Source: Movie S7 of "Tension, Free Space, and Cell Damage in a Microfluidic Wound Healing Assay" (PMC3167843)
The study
The authors grow confluent sheets of mouse mammary epithelial cells (CLS-1) and clear part of the sheet, either with a stream of trypsin in a microfluidic channel or by a classical scratch. They compare how cells at the free edge (leading edge) and cells further back (submarginal cells) behave, and test the role of cell-cell contact.

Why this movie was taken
It is the scratch-assay version of the E-cadherin blocking test; a companion movie shows trypsin clearing. An antibody against E-cadherin, a cell-cell junction protein, was added when the cells were seeded in a 20 mm dish. The sheet was then scratched with a 1 mL pipette tip. Cells are stained with CMFDA, a fluorescent cell dye, shown in grey; it labels the cells, not E-cadherin. Single panel, 25x objective; at the start the cleared space is on the left and the sheet on the right. The printed clock runs from 0 to 24 h over 145 frames, so about 10 min per frame. Scale bar 100 µm.

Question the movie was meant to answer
How do cells at the edge and further back in a scratched sheet behave when E-cadherin binding is blocked?

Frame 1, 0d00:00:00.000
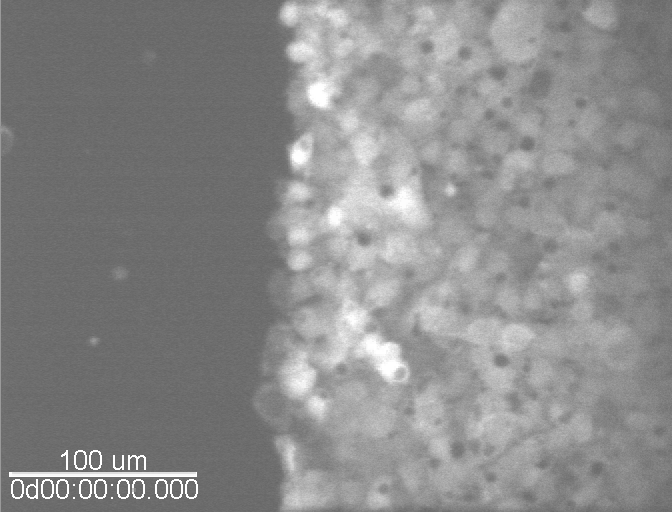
These mouse mammary epithelial cells form a crowded sheet in which each cell grips the dish through integrins and its neighbours through E-cadherin, which couples their actin cytoskeletons through catenins. In other epithelia, opening free space leads edge cells to extend lamellipodia and crawl outward, while cells behind are drawn along through junctional tension or move into the room that opens up. The antibody given at seeding should weaken E-cadherin binding, so the experiment asks whether edge and submarginal cells still advance together, or loosen and move individually. A scratch also tears cells, so injury is a second possible influence.

At time zero the sheet is freshly cut and has not begun to migrate: its margin is nearly straight, with no spread lamellipodia reaching into the almost empty space. Many marginal cells are rounded and bright, probably because they have retracted and thickened, putting more CMFDA in the light path. Faint spheres up to about 20 µm across bulge from the margin; these are probably blebs or injured cells that have lost dye, though dimly loaded rounded cells would look similar. Behind them the cells remain tightly packed, so the antibody has not prevented a near-continuous sheet. CMFDA cannot show how completely E-cadherin is blocked.

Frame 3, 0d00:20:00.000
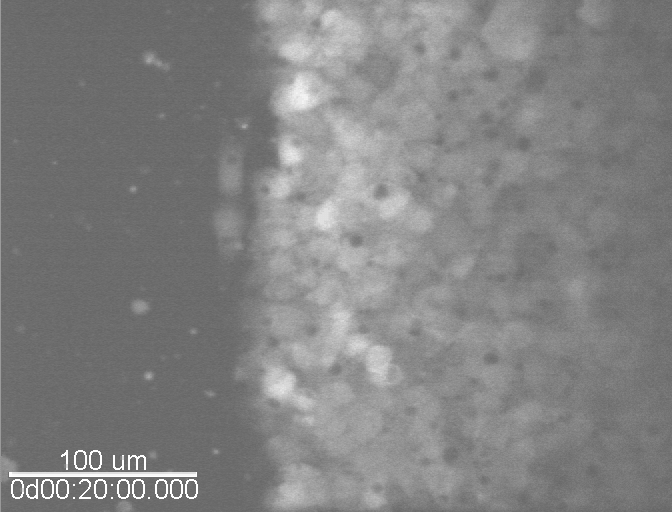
The cut sheet has begun moving into the free space within 20 minutes. Its margin has gone forward roughly 10–15 µm, and bright marginal cells have moved about 6–11 µm while dark spots a few rows back shifted only about 3–5 µm. A speck on the cleared surface stays put, so stage drift is an unlikely cause. This gradient suggests that edge cells are spreading and crawling while crowded cells behind relax into the space; elastic release after cutting may contribute. The dim, fuzzy fringe at the margin would fit thin protrusions, but softer focus prevents identifying lamellipodia.

The margin stays largely continuous, so partial E-cadherin function, other adhesions or simple crowding could be keeping neighbours together. The large faint sphere at the lower margin is no longer distinct, consistent with a bleb or damaged cell being lost. Two dim bodies, probably cells, appeared just ahead of the edge by 10 minutes and then separated along it; they may have detached from the sheet or settled from the medium.

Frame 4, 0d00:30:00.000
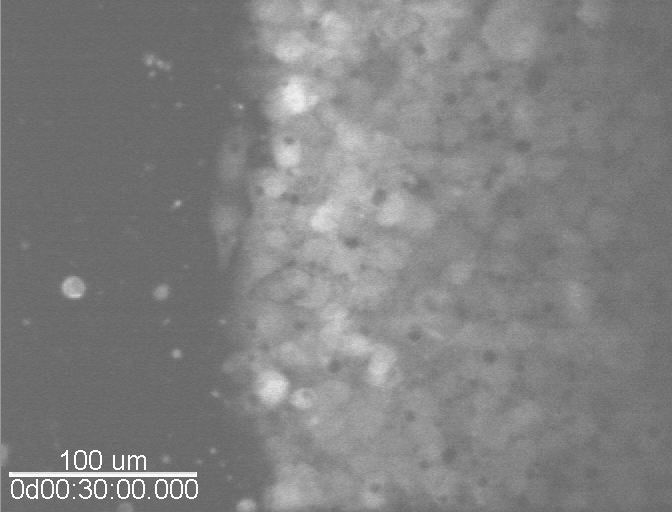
Edge cells are still moving into the free space, with the fastest movement at the margin. The dim front has gained roughly 4–6 µm in ten minutes, similar to its earlier pace. Bright marginal cells moved about 2–4 µm, and dark spots several rows back only about 1–3 µm. A front advancing ahead of its cell bodies fits actin-driven spreading, probably with relaxation of the crowded sheet behind. A dim lobe pushes outward beside the bright lower marginal cell, but neighbours still advance as a mostly continuous front, with no clear dispersal under the antibody.

The lower of the two isolated bodies now tapers to a point along the margin. This favours a living cell gripping and spreading on the dish, although its origin remains uncertain. It has not visibly headed into the open space. The round body, about 13 µm across, newly present in the clearing is probably a loose cell or fragment carried in by the medium; several smaller particles also shift independently of the sheet.

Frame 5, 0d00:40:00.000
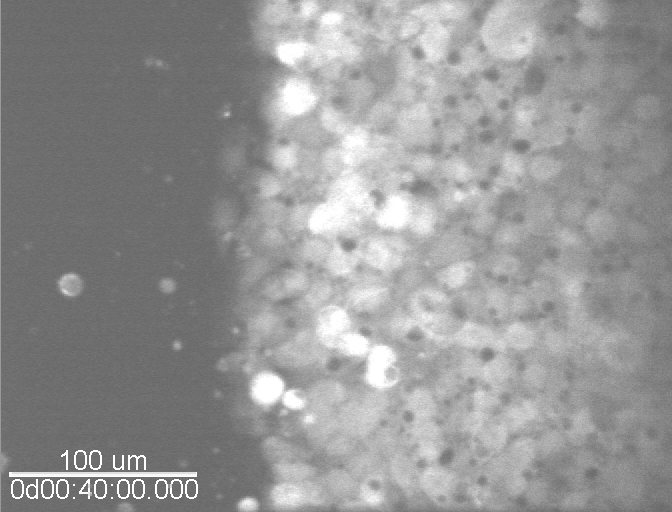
The sheet keeps creeping into the free space as a joined front, with little change in behaviour. The bright lower marginal cell and its small neighbour advance about 3–4 µm and the lobe beside them about 3 µm, while dark spots further back shift only about 0–2 µm. The large bright cell higher on the margin hardly advances, so progress is uneven along the edge.

The sudden sheet-wide brightening is almost certainly a change of focus or exposure, not dye uptake. Rounded cells have sharpened while the two isolated bodies have blurred, which suggests that the rounded cells stand higher and the isolated ones lie flatter on the dish; the low fringe can no longer be measured reliably.

Submarginal cells are now resolved as closely packed, rounded bodies without obvious separation, so the antibody has not visibly scattered them. The many dark spots, about 6–8 µm across, could be gaps, vacuoles or unstained cells. One bright cell contains a round, dim inclusion, perhaps a vacuole or an engulfed body.

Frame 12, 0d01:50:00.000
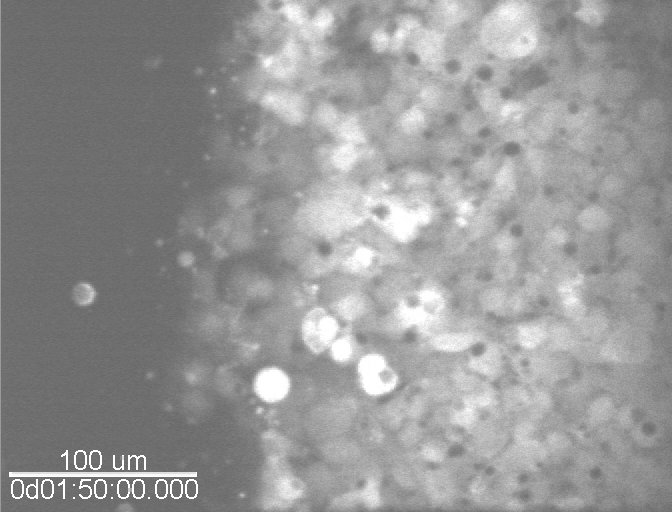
A broad tongue of low, dim cells now leads the advance, and the rest of the margin lags. Along the middle and lower edge the front gained about 20–30 µm in 70 minutes, against 10 µm or less near both ends. The big lower rounded cell stays within about 2–3 µm of its place while dim cells pass it, leaving it some 40 µm behind the front. It is probably poorly attached, perhaps perched on the sheet, so such cells were poor guides to edge speed in my earlier notes. Its small neighbour touches it by 0:50 and is gone by 1:20, through merging, engulfment or overlap.

Near the upper end, two rounded marginal cells lose their compact shape, as expected if they are respreading. Behind the tongue, dark spots shift about 12 µm near the edge but 5 µm deeper in, so submarginal cells follow with delay. The front looks looser and lumpier but not scattered, which fits weakened junctions or just cells thinning as they spread.

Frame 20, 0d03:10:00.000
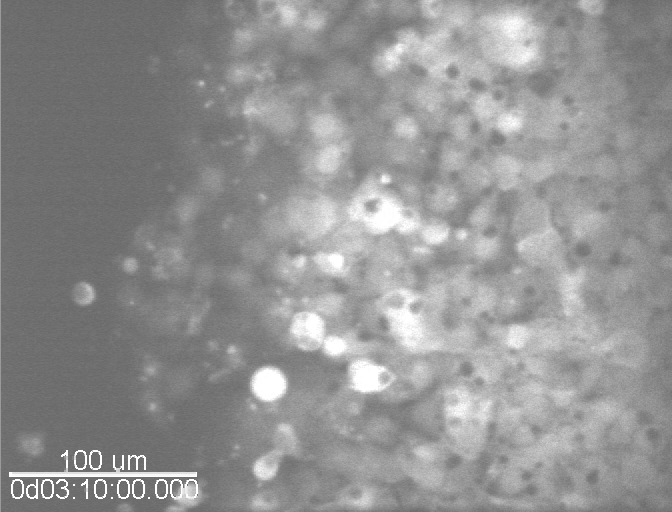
Low front cells keep pulling ahead of the crowded sheet, stretching the tongue into a thinner, patchier zone. A small round body riding at its tip, perhaps a bleb or rounded cell, moves about 30 µm in 80 minutes, over half of it between 2:30 and 3:00. The tongue's lower flank gains less, roughly 15–20 µm. Several large bright cells behind move only 4–8 µm, and the big rounded cell barely moves. Active crawling probably now dominates, since elastic release should have faded. Dim stretches between front cells could be real gaps, as expected with weakened E-cadherin, or very thin cells with little CMFDA in the light path.

Upper marginal cells also dim and lose their outlines, consistent with spreading, though focus contributes. Farther back, one small bright body shifts about 10 µm past its neighbour between 2:40 and 3:00, suggesting local rearrangement, yet most submarginal cells stay packed. At the lower margin, a cell rounds and then draws into a teardrop still joined to its neighbour, so some adhesion probably persists.

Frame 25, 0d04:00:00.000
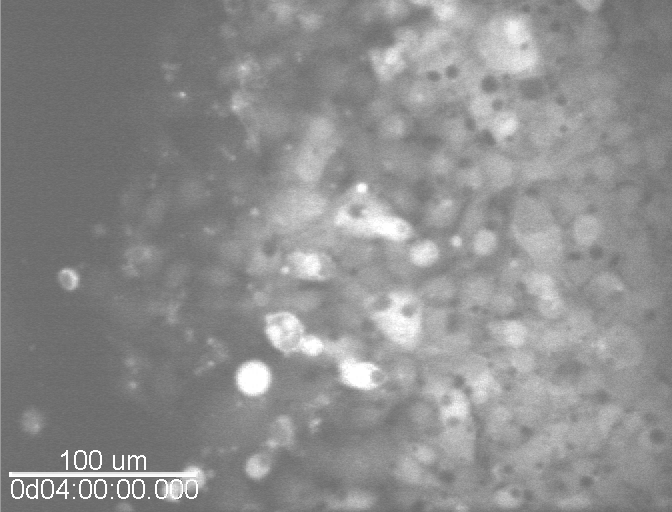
Movement has spread back from the front into the rows behind, as expected if followers pull or crawl into room the front opens. Near the margin, the bright cell with round inclusions and its small neighbour move forward together about 12 µm, and a brighter cell in the next rows travels about 14 µm while flattening. Vacuole-bearing cells farther back advance only 5–7 µm, and deep cells about 0–2 µm. One of these vacuolated cells elongates forward while its rear stays nearly in place, suggesting active migration, traction from neighbours, or both.

The large rounded cell, nearly stationary until about 3:20, then shifts about 9 µm without spreading. It is probably being carried by moving cells, so its earlier stillness did not mean it was decoupled from the sheet.

At the lower margin, the teardrop cell rounds again and sits slightly farther from its partner, perhaps through a weakening contact. The patchy tongue gains roughly 10 µm, but no cell clearly breaks away, leaving the effect of E-cadherin blocking unresolved.

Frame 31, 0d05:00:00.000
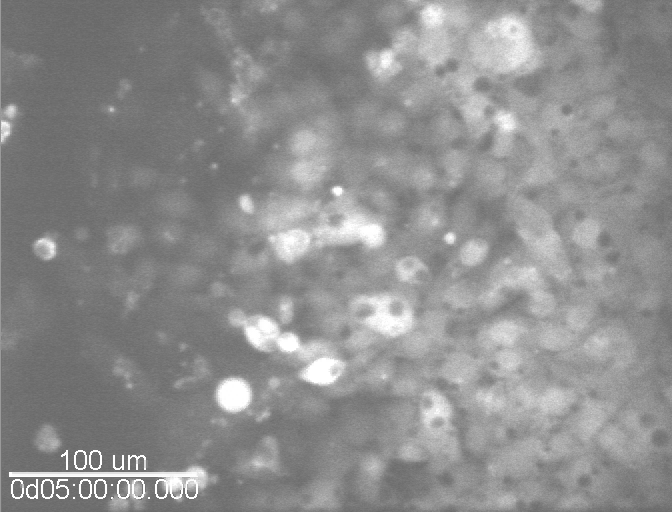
The cleared space is now being entered from both sides. Since about 4:00 a hazy band of dim cells, probably the opposite margin of the scratch, has come in at the far side of the view and moved roughly 14 µm toward this sheet. About 30 µm of dark dish still separates it from the tongue at the narrowest point. On this side dim front cells continue outward, some about 13 µm, without clear mass scattering.

Movement also reaches several rows back, but neighbours follow their own paths. The bright vacuole-bearing cell near the lower margin covers about 19 µm in an hour and becomes teardrop-shaped, closing on the pair ahead, which gains 12–13 µm. The large two-vacuole cell behind advances only about 8 µm as it broadens, and deep cells about 0–2 µm. Another cell moves obliquely, about 14 µm, until it meets an elongated neighbour. Unequal speeds and shifting contacts fit looser coupling, but crowded sheets with intact junctions also rearrange, so this does not prove the antibody's effect.

The large rounded cell drifts another 13 µm without spreading, probably carried along. The bright cell "with inclusions" now resolves into lobes, so it may be a blebbing cell or a cluster. At the lower margin, the rounded partner is no longer distinct, while the remaining cell becomes triangular, probably respreading.

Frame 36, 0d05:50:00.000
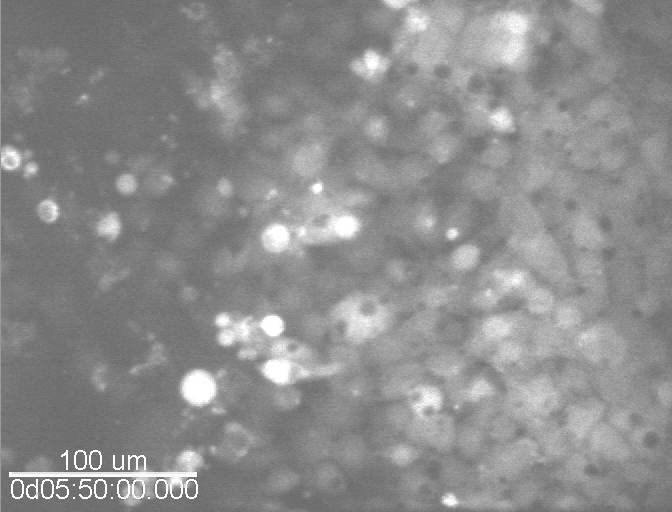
The two sides of the cleared space are meeting. Between about 5:20 and 5:50 the dark strip at mid-height fills with dim signal, as cells from the far side move inward at roughly 6–8 µm/h against about 10 µm/h outward on this side. A loose round body that had drifted ahead of the tongue turns back with the incoming cells. So the space is probably closing by the joining of two margins, each led by low, spread cells.

Behind, individual cells polarise, round or break up. The vacuole-bearing teardrop cell advances about 23 µm in 50 minutes and draws out a thin tail of about 25 µm, which appears from 5:10 to 5:20. Its rear then creeps forward more slowly than its body, probably because the tail still grips the dish or a neighbour while actomyosin contraction pulls it in. The lobed cell ahead loses its compact mass between 5:20 and 5:50, leaving small rounded bodies beside an intact bright sphere. This favours blebbing and possibly death; scratch injury or lost adhesion could contribute. Higher up, the ends of an elongated bright pair round into spheres still bridged by dimmer material, suggesting retraction or early mitosis.

The two-vacuole follower flattens and gains about 11 µm, while deep cells shift only 2–4 µm. The large rounded cell travels about 19 µm unspread, probably still carried along.

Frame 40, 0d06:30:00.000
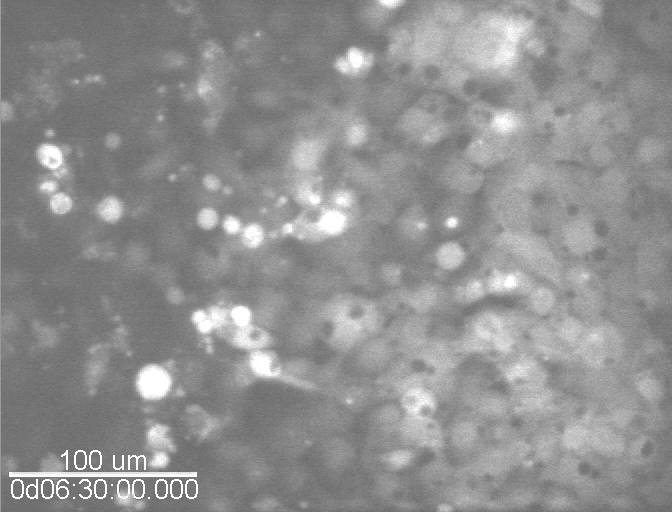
The two margins go on joining, so forward movement here increasingly runs into oncoming cells. Far-side cells move inward at up to about 9 µm/h and meet this sheet's dim cells along a zone roughly 50 µm inside the far border of the view, where net movement is near zero; a stretch toward the lower end stays dark.

Well behind that zone, cells keep outpacing the deeper sheet. The tailed cell slows to about 9 µm in 40 minutes, while its tail straightens and swings obliquely beside an enlarging dark area, probably because it still holds tension from a rear anchor. A vacuole-bearing cell beside it advances about 21 µm, against 7 µm for the two-vacuole follower and 2–6 µm deeper in. Farther back, a dark slit about 30 µm long sharpens between submarginal cells. Both openings could be gaps from weakened contacts or very thin cells.

The lobed fragments and their bright sphere stay together and move 12–18 µm, so they are probably carried by underlying cells. In the pair above, the outer sphere is smaller by 6:30 beside a new small body, while blebs gather around its partner; fragmentation now looks likelier than mitosis. Another round body drifts inward across the contact zone, so some of these bodies are loose arrivals.

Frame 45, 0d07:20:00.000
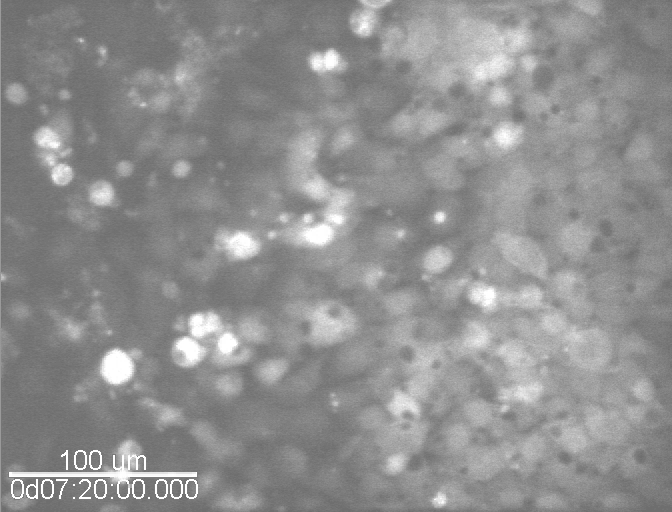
Rear release lets one cell, many tens of micrometres behind the zone where the two margins met, surge ahead of its neighbours. The tailed cell jumps about 19 µm between 6:30 and 6:40 as its tail disappears, gains another 20 µm by 6:50 while passing the vacuole-bearing cell, then nearly stops and rounds up. This burst and stall fit a tensed rear anchor letting go and the cell body recoiling, although whether it gripped the dish or a neighbour remains unknown. A dim oval body left where the tail lay may be a tail remnant or a cell beneath.

The last dark stretch of the cleared space, toward the lower end, fills with dim cells by about 7:00, so no open dish remains obvious in view. The two-vacuole follower keeps a steadier pace, about 12 µm in 50 minutes, while deep cells move 3–4 µm. The submarginal slit fades by 7:00, so it was not a lasting tear. Dim cells nearer the contact zone align into an oblique strand, probably still in contact.

Higher up, separate rounded bodies gather into one compact mass with a smaller companion, which weakens my fragmentation reading: reversible blebbing or clustering is also possible.

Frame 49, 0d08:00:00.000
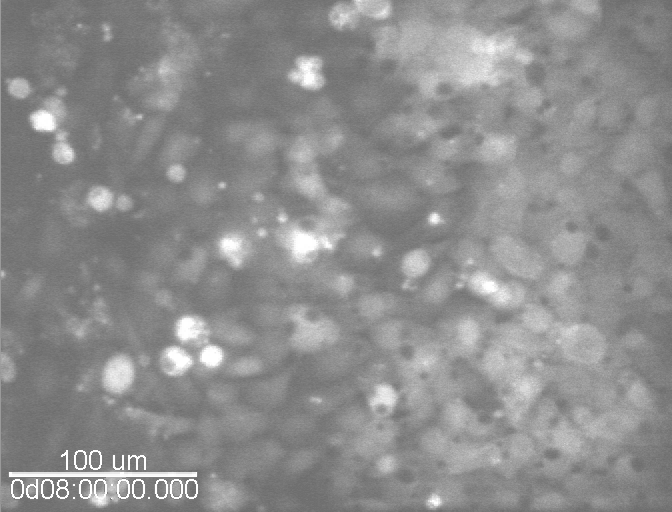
Cells behind the contact zone keep moving toward it, although the zone itself hardly shifts. Speed now peaks about 100 µm behind it, at roughly 10–11 µm/h, falling toward the zone ahead and the deep sheet behind, so followers are closing up on cells that have met the opposite side. Near the lower end, a dim rounded cell elongates into a spindle and travels about 15 µm in 40 minutes, outpacing the adjacent bright trio (5–11 µm) and the two-vacuole follower (about 9 µm). Deep cells shift only about 4–5 µm.

In the trio, one lobed body smooths into a single sphere by 7:50. Reversible, actomyosin-driven blebbing would do this, so lobing alone is not evidence of death. By contrast, a separate bright body near the upper end, already two-lobed, becomes four-lobed as it moves about 12 µm; blebbing, fragmentation or a turning cluster all remain possible.

The bright sphere ahead of the trio becomes oval and dimmer, perhaps beginning to flatten. Behind it, a submarginal vacuole-bearing cell advances about 10 µm while rounding up, probably reducing its attachments. Neighbours thus adopt different shapes, yet dim cells still occupy the space between them, so clear scattering under the antibody remains unproven.

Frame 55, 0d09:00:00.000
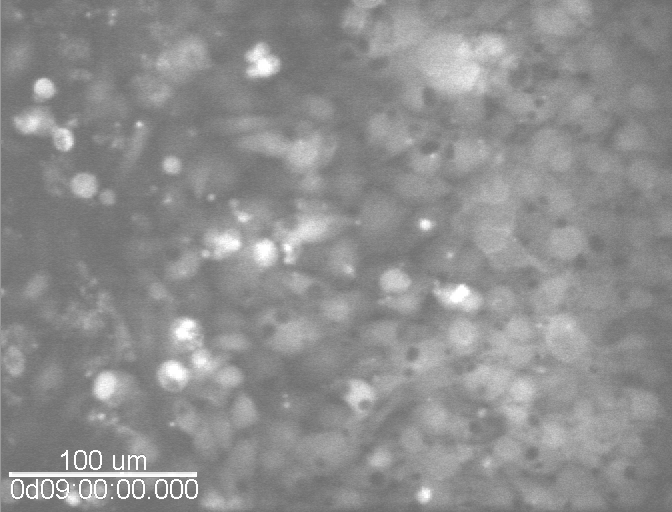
Movement is stalling outward-in: cells that have met the opposite side slow first, while those several rows back keep coming. Within about 60 µm of the contact zone net movement has dropped to about 0–3 µm/h, against 7–10 µm/h farther back. Two submarginal bodies advance about 15–17 µm, the two-vacuole follower about 11 µm, and the lower trio only 4–8 µm; some deep cells also gain up to about 10 µm. Followers are thus closing up behind cells with no room left. In other systems cells that collide stop migrating toward each other, contact inhibition of locomotion [PMC4761371]; that or simple crowding could act here. One outermost rounded body moves inward about 13 µm, and lies where far-side cells came in.

In the centre, the bright mass elongates by 8:30, then resolves into a sphere ahead of a dimmer, tapering cell, and the pair draw apart. Separation of overlapping or weakly adherent cells seems likely; division is possible, but I see no mitotic sequence. The lobed body near the upper end travels about 24 µm, still clustered.

The trio's smooth sphere dims and shrinks, perhaps by flattening or losing material. Local separations fit weakened E-cadherin, but low cells still fill the surroundings.

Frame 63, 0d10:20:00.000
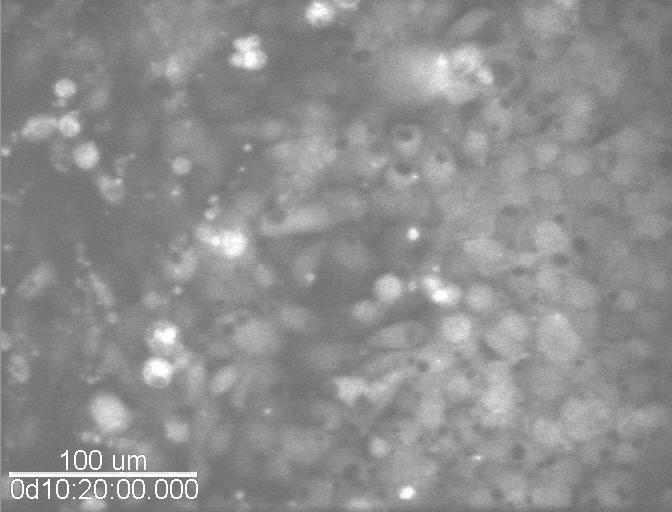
The stall spreads back from the contact zone while the rows behind still press forward, so the gradient of movement is reversed: cells within about 50 µm of the zone barely move, but those deeper in advance about 5–8 µm/h. Behind the stalled cells, individuals stretch and move separately. The two-vacuole follower gains about 20 µm in 80 minutes, against 8–12 µm for the two bright rounded cells ahead, so followers are still closing up. Beside it, the tapering cell lengthens toward the contact zone, while a vacuole-bearing submarginal cell draws into an oblique streak from about 9:40. Such stretching fits traction at one end with adhesion holding the other; dark areas between these cells could be gaps or thin cells.

The bright sphere that had separated from the tapering cell travels about 17 µm and meets the lobed mass ahead. Contacts are therefore exchanged rather than simply lost, as expected with weak coupling, though intact sheets also rearrange.

Near the lower end, the oval sphere becomes broader and dimmer by 9:30 and remains so, supporting respreading. Several outermost rounded bodies shift sideways or inward by 5–16 µm; they lie beyond the contact zone, so they may ride on far-side cells or be loosely attached.

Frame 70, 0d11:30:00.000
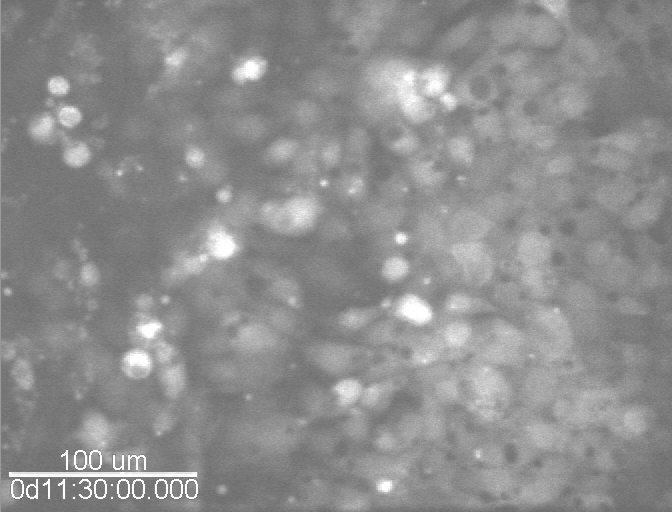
Movement toward the closed space is dying out, and cells behind it switch from stretching to pulling in their rears. Cells up to about 100 µm behind the contact zone now average only about 0–3 µm/h; deeper rows still advance about 4–8 µm/h until about 11:00. Between 10:40 and 11:00, the long central cell shortens and thickens, its leading end nearly fixed and its vacuole still visible. The oblique streak contracts over the same period into a compact bright body beside a dimmer one; the dimmer body may be a neighbour that had overlapped it. Rear release with actomyosin contraction would fit, so their stretching was temporary rather than a steady lengthening.

Neighbours also swap places. A bright submarginal cell advances about 17 µm, mostly after 10:40, while the sphere ahead slips sideways about 11 µm. A broad patch higher up resolves into two separating bodies by 11:20. Yet the upper rounded cluster moves about 20 µm as a group, so some adhesion or shared support persists. Loosening is therefore uneven.

At the outermost group, one body gives way to scattered specks, probably fragmentation and death; scratch damage or poor attachment could contribute.

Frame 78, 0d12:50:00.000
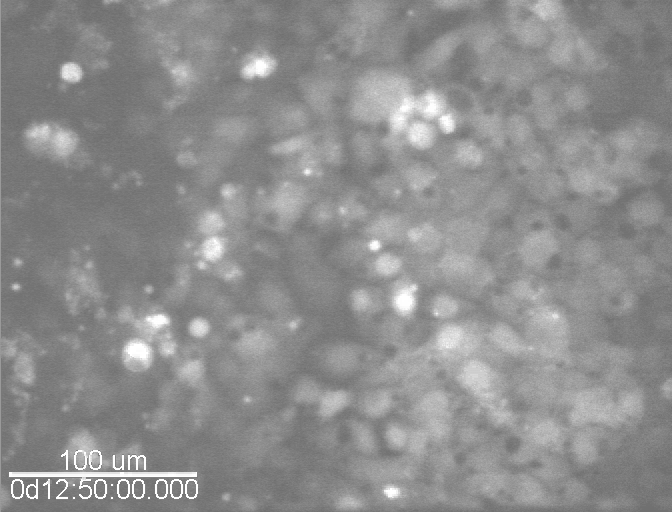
The sheet has come to rest: the slowing that began where the two sides met now reaches the deepest rows, with average movement of about 0–3 µm/h throughout. Loss of free space is the likeliest reason, through crowding or contact inhibition. Cells go on changing shape in opposite ways. The broad bright central mass loses its compact outline, mostly between 12:20 and 12:40, leaving a dim, diffuse area; spreading would thin the dyed cytoplasm this way, though a low cell may simply be exposed as an overlying one leaves. An oval cell above it narrows into a spindle. In contrast, the tapered cell beside the brightest submarginal cell rounds by 12:40, probably as its protrusion retracts. These submarginal neighbours gain only about 5–9 µm in 80 minutes.

Contacts remain uneven. The streak trailing from the bright rounded cell nearer the contact zone breaks into separate bodies by 12:40, suggesting retraction, detachment or fragmentation, whereas bodies in the upper cluster become distinct without dispersing. Farther back, a large vacuolated cell stretches obliquely, so mobility persists among followers. In the outermost group, one sphere disappears by 12:00 and two others draw together, supporting loose attachment rather than directed migration.

